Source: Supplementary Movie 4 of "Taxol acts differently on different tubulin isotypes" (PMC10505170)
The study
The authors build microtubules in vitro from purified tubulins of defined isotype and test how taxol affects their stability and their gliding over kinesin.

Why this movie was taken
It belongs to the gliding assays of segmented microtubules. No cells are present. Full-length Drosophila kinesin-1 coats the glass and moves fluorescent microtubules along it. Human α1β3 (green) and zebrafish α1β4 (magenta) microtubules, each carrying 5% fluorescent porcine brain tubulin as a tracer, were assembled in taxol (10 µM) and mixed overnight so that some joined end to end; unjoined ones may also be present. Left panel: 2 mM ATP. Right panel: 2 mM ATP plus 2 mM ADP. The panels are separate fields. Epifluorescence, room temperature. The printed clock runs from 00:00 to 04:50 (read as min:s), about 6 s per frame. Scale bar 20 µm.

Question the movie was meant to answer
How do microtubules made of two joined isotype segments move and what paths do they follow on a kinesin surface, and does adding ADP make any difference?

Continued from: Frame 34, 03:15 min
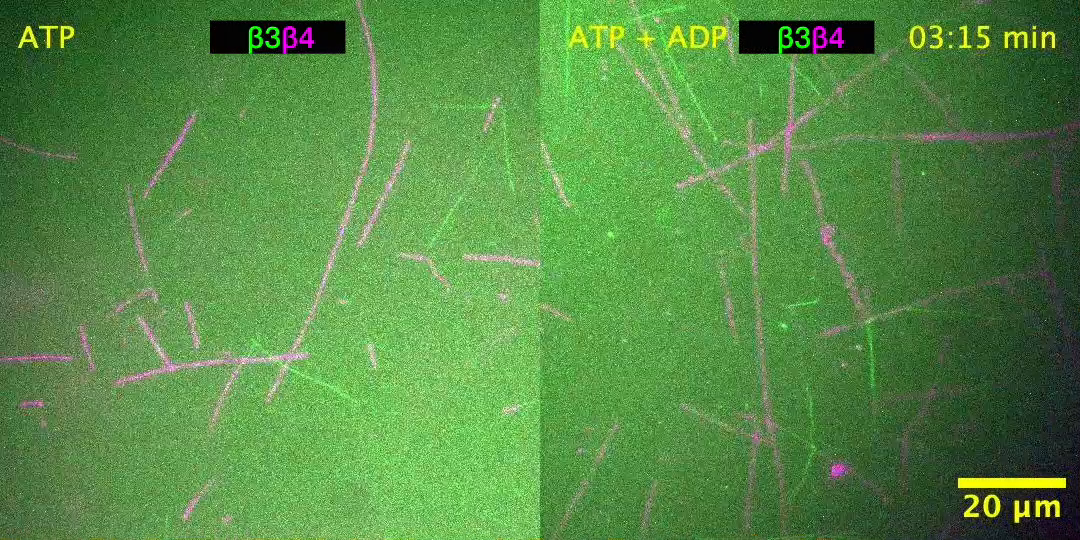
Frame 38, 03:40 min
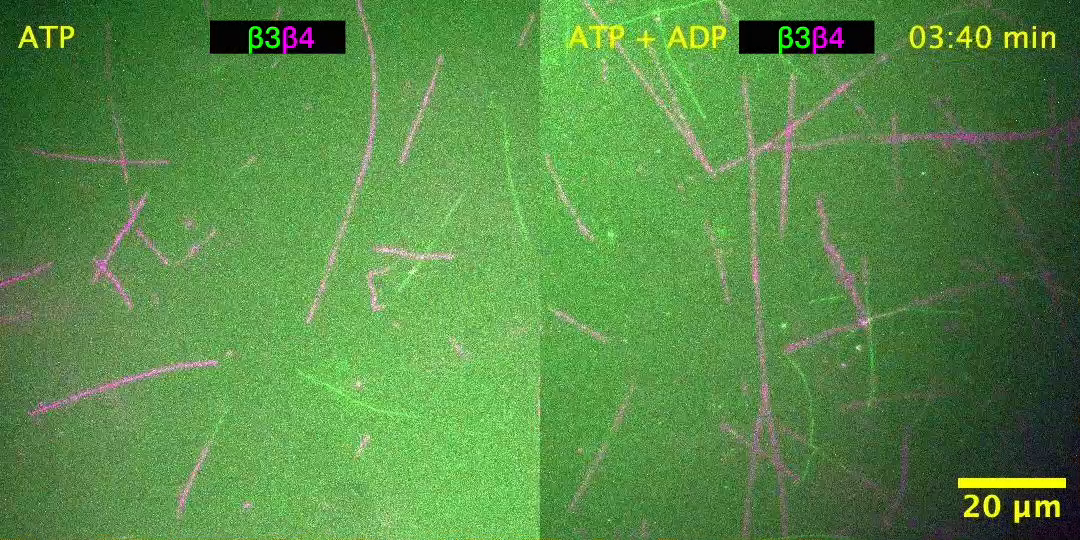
Kinesin keeps both fields gliding, and the leading lattice still tracks with speed. In 25 s with ATP, β4 filaments cover about 17 µm and β3 filaments about 10–12 µm; with ADP, β4 covers 7–8.5 µm and a short β3 piece about 5 µm. As one ATP-driven β4 piece glides clear of the horizontal filament, it reveals a faint β3 tail behind it. This probable β4-led join covers about 16–17 µm, so a slower tail does not visibly hold back a β4 leader.

With ADP, the follower's rear advances about 7 µm, near the pace of free β4. The β4 behind the crossing shortens from about 31 to 24 µm, and its knot spreads into a thickened length; overlap explains much of this, with compression behind β3 adding to it. The β4 piece now extending backward from the crossing is the short tip of the oncoming filament, whose β3 body follows it along the zigzag leader's line. Its steady retreat at about 0.2 µm/s shows antiparallel sliding past the leader. The zigzag's own junction is hidden at the crossing.

With ATP, the bent β4 piece turns sharply again, probably as motors catch its free tip.

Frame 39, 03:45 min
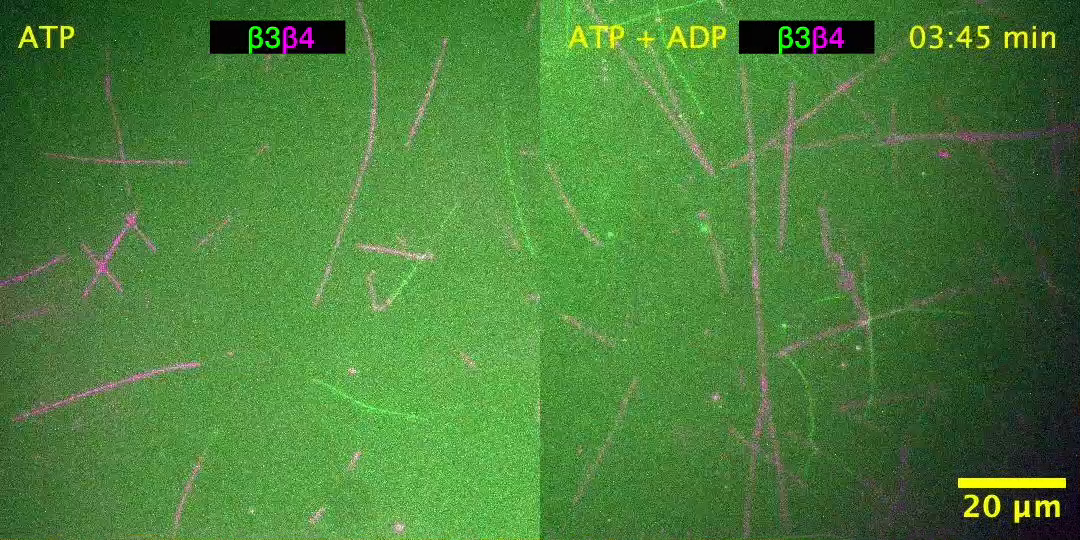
Kinesin steers a free β4 tip into a chance meeting with β3 while gliding continues at the earlier rates. With ATP, the bent β4 piece, still about 11 µm long, advances roughly 3.5 µm. Its rear follows the curve already laid down, losing its upper arm, while its front swings around until it touches the near end of a faint β3 filament. The resulting "V" looks like a joined filament, but its parts arrived separately, so it is probably a contact rather than annealing; whether they cross or guide each other is not yet visible.

Other ATP-driven β4 filaments gain 3–3.5 µm, with several crossing undeflected, against about 2–2.5 µm for β4 with ADP.

The kinked β4 with ADP remains crowded into about 23 µm behind the crossing, its rear advancing only 1.5–2 µm. The β3 signal extending back past the crossing belongs to the oncoming β4-tipped filament, so it does not count against the zigzag's own β3 leader.

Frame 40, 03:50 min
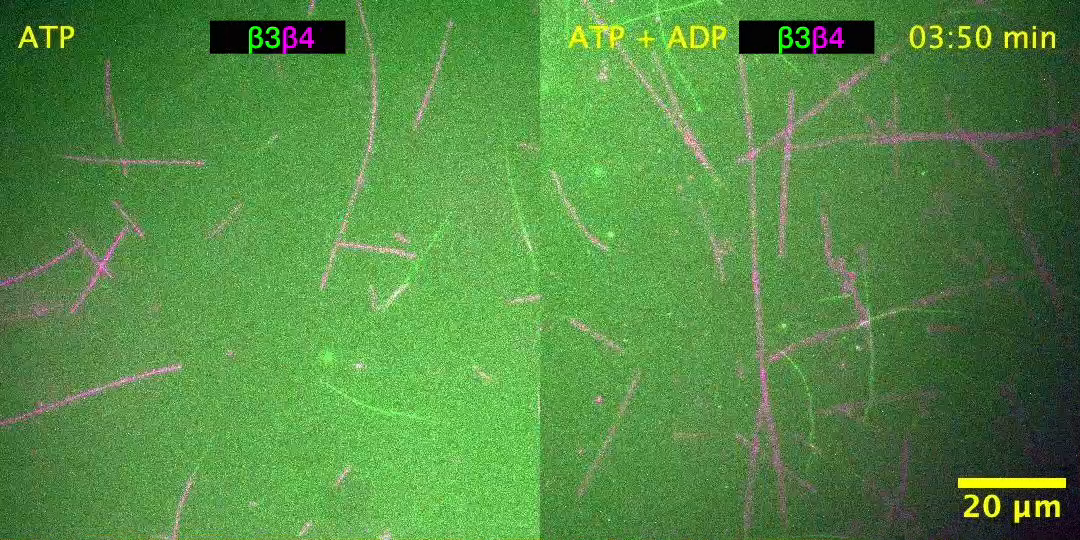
Kinesin now feeds the bent β4 filament along the β3 filament it touched, so the contact is probably becoming guiding rather than crossing or annealing. With ATP, β4's trailing arm shortens from about 7 to 4 µm while its leading arm lengthens by a few µm, keeping to the line of β3. Both labels appear to overlap there, as expected if β4 slides beside β3. A rigid end-to-end join would not let one arm grow at the other's expense. The corner stays nearly in place because successive motors draw the lattice around the same path. β3's own direction is too faint to read.

Elsewhere with ATP, β4 gains about 3–3.5 µm and another β3 about 1.5 µm. A horizontal β4 has just reached the long curved filament, which does not visibly bend.

With ADP, β4 gains about 1.5–2.5 µm. The kinked β4 behind the crossing shifts 1 µm or less, so crowding persists, while the oncoming β4 tip slides about 1 µm farther backward beside it.

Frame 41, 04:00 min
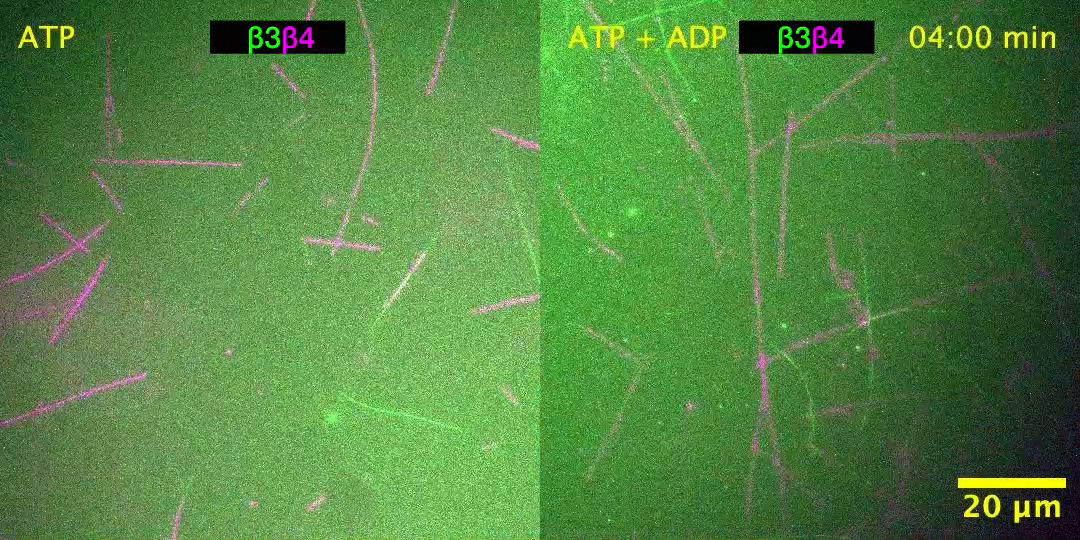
Kinesin has now pulled the bent β4 filament fully onto the β3 filament's line, confirming guiding. With ATP, the corner and trailing arm are gone, leaving a straight β4 stretch about 11–12 µm long whose front gained about 6 µm in 10 s. Faint β3 extends past both its ends and appears shifted 3–5 µm the opposite way, so the two probably slide antiparallel on shared motors rather than being joined.

Elsewhere with ATP, β4 covers 6.5–7 µm, and the horizontal β4 crosses the long curved filament without deflecting it. With ADP, β4 covers about 2.5–4 µm; two filaments have just met tip to tip in a "V", apparently another chance contact.

The kinked β4's rear gains about 4 µm while the bright spot at the crossing stays put, leaving about 18 µm of β4 behind the crossing. Not all of this is shortening: β4 has appeared up to about 8 µm beyond the crossing, on the β3 leader's line and about where the zigzag's junction would be at its earlier pace. The zigzag is therefore probably passing the crossing behind its leader, while the β3 reaching back beside it glides the other way.

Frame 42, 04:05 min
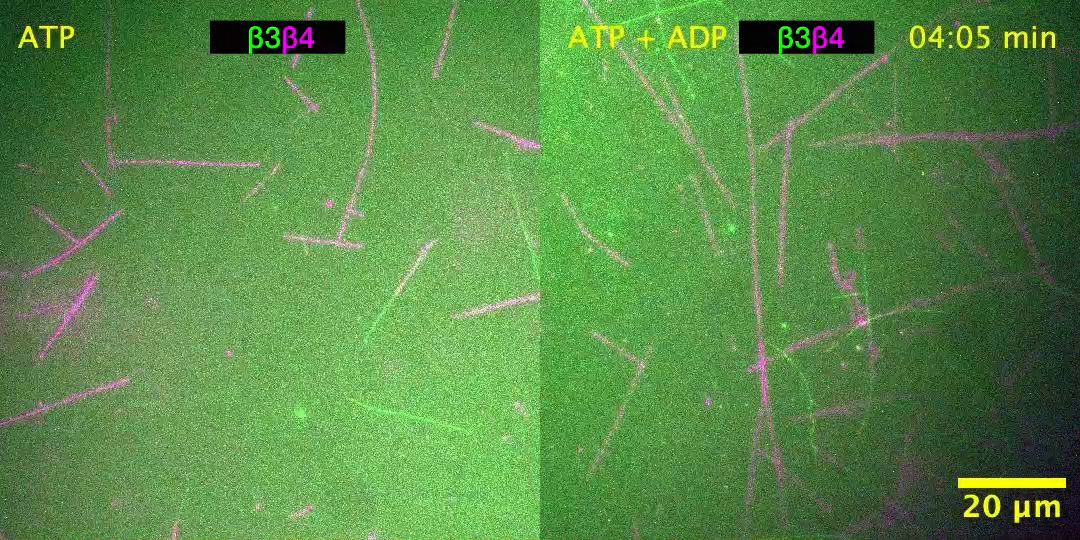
Kinesin keeps driving the guided pair apart along one line, confirming antiparallel sliding. With ATP, the β4 filament stays about 11–12 µm long while both its ends advance about 3 µm. The β3 end behind it moves about 2 µm the opposite way, so the β3 exposed beyond β4's rear lengthens from roughly 6 to 11 µm. One rigid joined filament could not do this; each lattice follows its own polarity on the shared motor bed. β3 again appears slower, and a separate β3 filament gains only about 1.6 µm against 3–3.5 µm for other β4.

With ADP, β4 still gains about 2–3 µm. The tip-to-tip "V" is opening into a crossing as one filament passes beyond the corner, confirming a chance contact.

The β4 behind the crossing is still shortening: its rear gains about 2 µm, and the middle bulges into a small hook. β4 remains on the β3 leader's line beyond the crossing. Fast β4 from the zigzag and its follower, crowding against slower lattice ahead, would buckle in this way; the crossing filament may add resistance.

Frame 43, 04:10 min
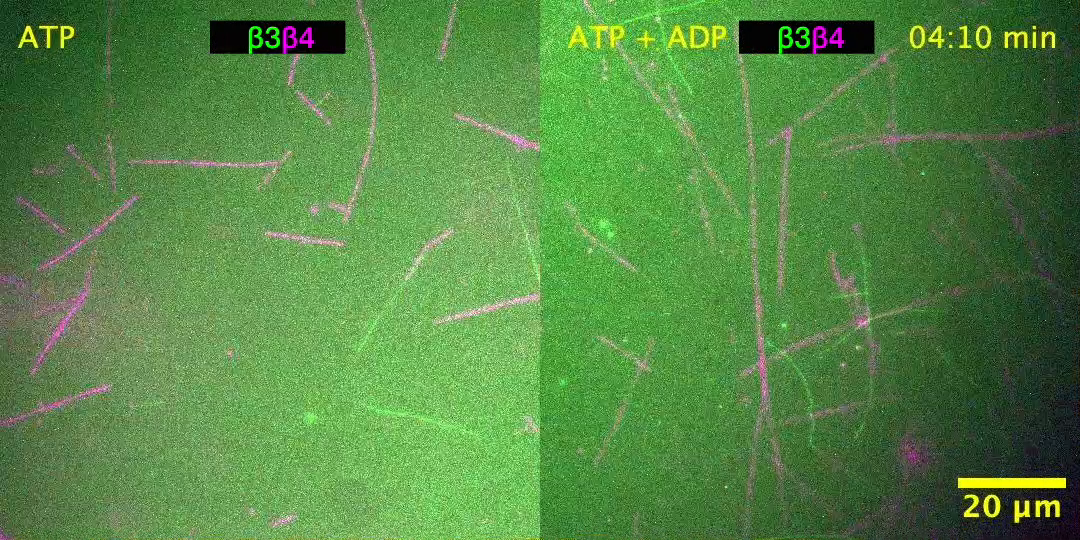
Kinesin has carried the guided β4 filament past its β3 partner's far end, and the freed tip now departs from the shared line. With ATP, β4's front third bends away while its rear stays along β3's path; both ends gain about 3.5–4 µm as β3's end moves about 2 µm the opposite way. Motors ahead of β3 have probably caught the flexible tip at a new angle, so guiding appears to last only while the lattices overlap.

Elsewhere with ATP, β4 gains 3–3.5 µm. The long curved filament and the horizontal β4 have crossed and separated without visible bending.

With ADP, β4 gains about 1.5–2.5 µm, and the former "V" is now a clear X, so its two filaments are crossing. The kinked β4's rear moves up about 2 µm while the bright spot at the crossing stays put. Beyond it, the β4 stretch has lengthened toward the β3 leader, whose front curves gently onward. β4 is therefore passing the crossing, not simply stopping there.

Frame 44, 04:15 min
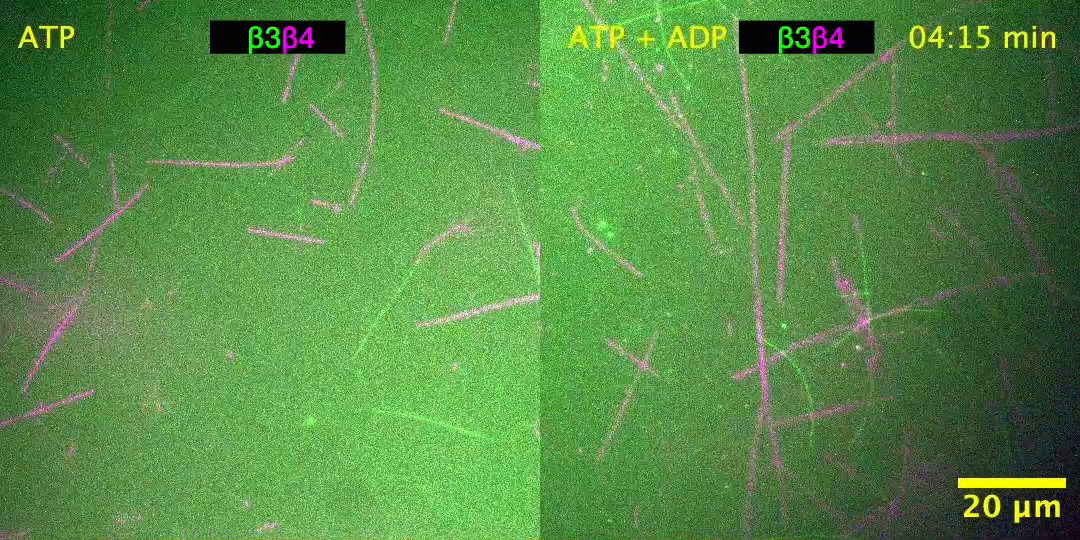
Kinesin lets chance contacts come apart again, each filament following its own polarity. With ADP, the two β4 filaments whose ends formed a corner now show a gap: the vertical one moves about 2 µm away from the contact while the diagonal one moves about 2 µm in another direction. They were touching, not joined. The former "V" remains an X as both filaments slide on 1.5–2 µm.

With ATP, the β4 filament leaving its β3 partner gains about 3–3.5 µm at both ends, and its free front curves farther from the shared line while its rear still overlaps β3. β3's opposite end moves only 1.5–2 µm. This supports motors ahead steering the released tip. Other β4 filaments gain about 3–3.5 µm. The horizontal one appears to end in an upturned tip, but a short crossing piece lies there, so I cannot call it deflected.

The kinked β4 with ADP stays compacted behind the crossing, its hook thicker and its rear shifting 1 µm or so. Beyond the crossing, however, β4 now reaches about 10 µm along the line to its β3 leader, so the crossing gathers the excess without stopping the filament.

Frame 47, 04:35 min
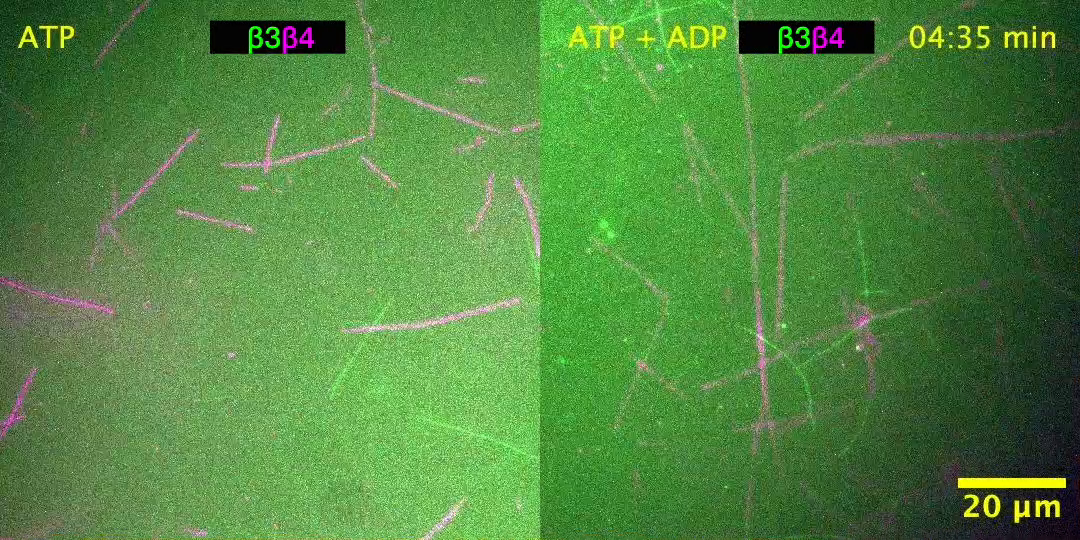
Kinesin has now separated the guided pair and keeps steering free β4 tips, while the speed ranking holds. With ATP, the β4 filament has left its β3 partner; its tip turned sharply twice and its rear followed round each bend, as expected if motors ahead caught a flexible end. Over 20 s, other β4 filaments gain about 13–14 µm and β3 about 9 µm; with ADP, β4 gains about 6–7 µm. One ATP-driven β4 crosses the former β3 partner without visibly bending it.

The horizontal β4's upturned front was real after all: the filament now curves that way as it advances. Its tip meets the long curved filament's departing rear, making a corner that looks like a join. With ADP, two β4 tips also converge from opposite directions into a corner, another chance contact.

The kinked β4's rear has gathered into a knot at the crossing, while a curved β4 stretch 14–15 µm long now runs beyond it to the β3 leader. That junction has kept to about 0.2 µm/s, so a slow β3 leader is very probably still joined. The excess β4 has piled up at the crossing, where local resistance and overlap with the follower could both contribute.

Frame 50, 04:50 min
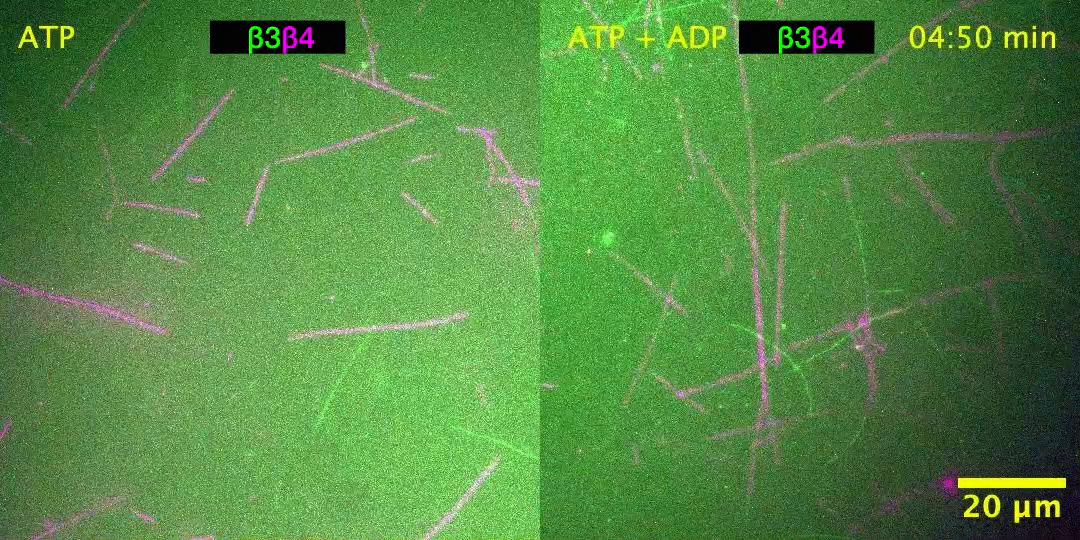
Kinesin keeps every filament on its own course, so contacts that looked like joins come apart while real joins hold. With ATP, the corner between the upturned β4 and the long curved filament opens as each glides about 9 µm its own way. A short β4 crossing the upturned filament now just meets its rear, making another false corner. With ADP, the two converging β4 tips have passed into an X.

In contrast, a probable β4-led join with ATP stays together for about 10 µm, its β3 tail close behind. That matches free β4 (10–11 µm) and exceeds lone β3 (about 6–7 µm), supporting the idea that a β4 leader pulls β3 at its own pace. β4 with ADP covers only about 4–5 µm. The ADP join with only a short β4 tip ahead of a long β3 body also stays intact but gains about 3 µm, so a short leader does not carry a long tail at full β4 speed.

The ADP knot scarcely moves at its crossing and keeps irregular side loops. Ahead of it, a smooth curve of β4 about 17 µm long follows the still-advancing β3 leader. The squiggle was therefore not fixed in the lattice; excess β4 has stayed behind at the crossing, through local resistance, overlap or both.

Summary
Kinesin-1 fixed to the glass burns ATP and drives each microtubule along its own axis. The lattice's polarity sets its direction, and many motors share the load. Gliding is continuous from 00:00 to 04:50. With ATP, β4 filaments run at about 0.65–0.7 µm/s and β3 at about 0.44 µm/s. With ADP added, β4 falls to about 0.3–0.35 µm/s and β3 to about 0.15–0.2 µm/s, as expected if ADP competes for the motor's nucleotide site.

Filaments usually cross without deflecting, but both isotypes can be steered. With ATP, a β4 filament slid antiparallel along a β3 filament and left it (03:45–04:35); lone β3 filaments turned sharp corners in both conditions. Several apparent joins were chance contacts that later opened. Trailing β4 squiggled in both conditions. With ATP, one wavy filament shed coils from its rear. With ADP, a zigzag β4 stayed kinked behind a β3 leader, was caught by a β4 follower (by 03:00) and crossed another filament, leaving a nearly stationary knot there while smooth β4 continued behind the leader.

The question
Probable joined filaments travel intact in either order, and order affects both speed and path. β4-led joins stayed straight or gently curved and, with a long β4 front, ran at β4 speed; one with only a short β4 tip and a long β3 body was slower (0.22 µm/s with ADP). A long β3-led join with a tiny β4 tail ran at β3 speed without visible squiggling. Long β4 behind β3 squiggled. With ADP, the zigzag's β3 leader crept at about 0.18 µm/s, and its contour was about 7–17% longer than its chord, against 1% for straight filaments; its swings grew from about 1.2 to 2.2 µm by 02:45. With ATP, the wavy filament's excess was only about 4–5%, and coils formed at its rear at 00:10, 01:05 and 01:20 as its β4 shortened from about 25 to 6–7 µm. Fast β4 pushing on slow β3 and buckling explains both best. ADP thus slows gliding roughly twofold or more, preserves the ranking, and accompanies larger, longer-lasting squiggles. This rests on one clear example per field, and the ATP β3 leader is visible only from 00:45.

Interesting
1. Lone β4 outruns lone β3 about 1.5-fold with ATP. I am fairly confident of the difference. It is too large for lattice spacing alone; tail sequence, lattice state or species could alter motor kinetics. Recombinant human β3 microtubules glided at 0.65 µm/s on another kinesin-1 (PMC4735607), so slowness is not fixed for β3 in all conditions. Single-kinesin tracking on each lattice, with tail swaps, would test this.

2. Crossing, antiparallel guiding and cornering all occur (02:20–02:45, 03:50–04:15). With ADP, a β4-tipped filament also met the zigzag's β3 leader head-on (about 02:30) and slid past it. What decides between outcomes, perhaps encounter angle and flexible tips, is a guess. Polarity-marked filaments and varied motor density would test it.

3. Buckled β4 is reversible but also breaks. Shed coils straightened and glided off (01:20–02:20), so the bends are not fixed in the lattice. Why ADP should enlarge squiggles is unknown; perhaps weakly bound motors let the filament slip sideways more easily. Overlap with the follower exaggerates the ADP compaction after 03:00. Sparse TIRF imaging of isolated joins, with segment lengths and ADP varied, would separate these.

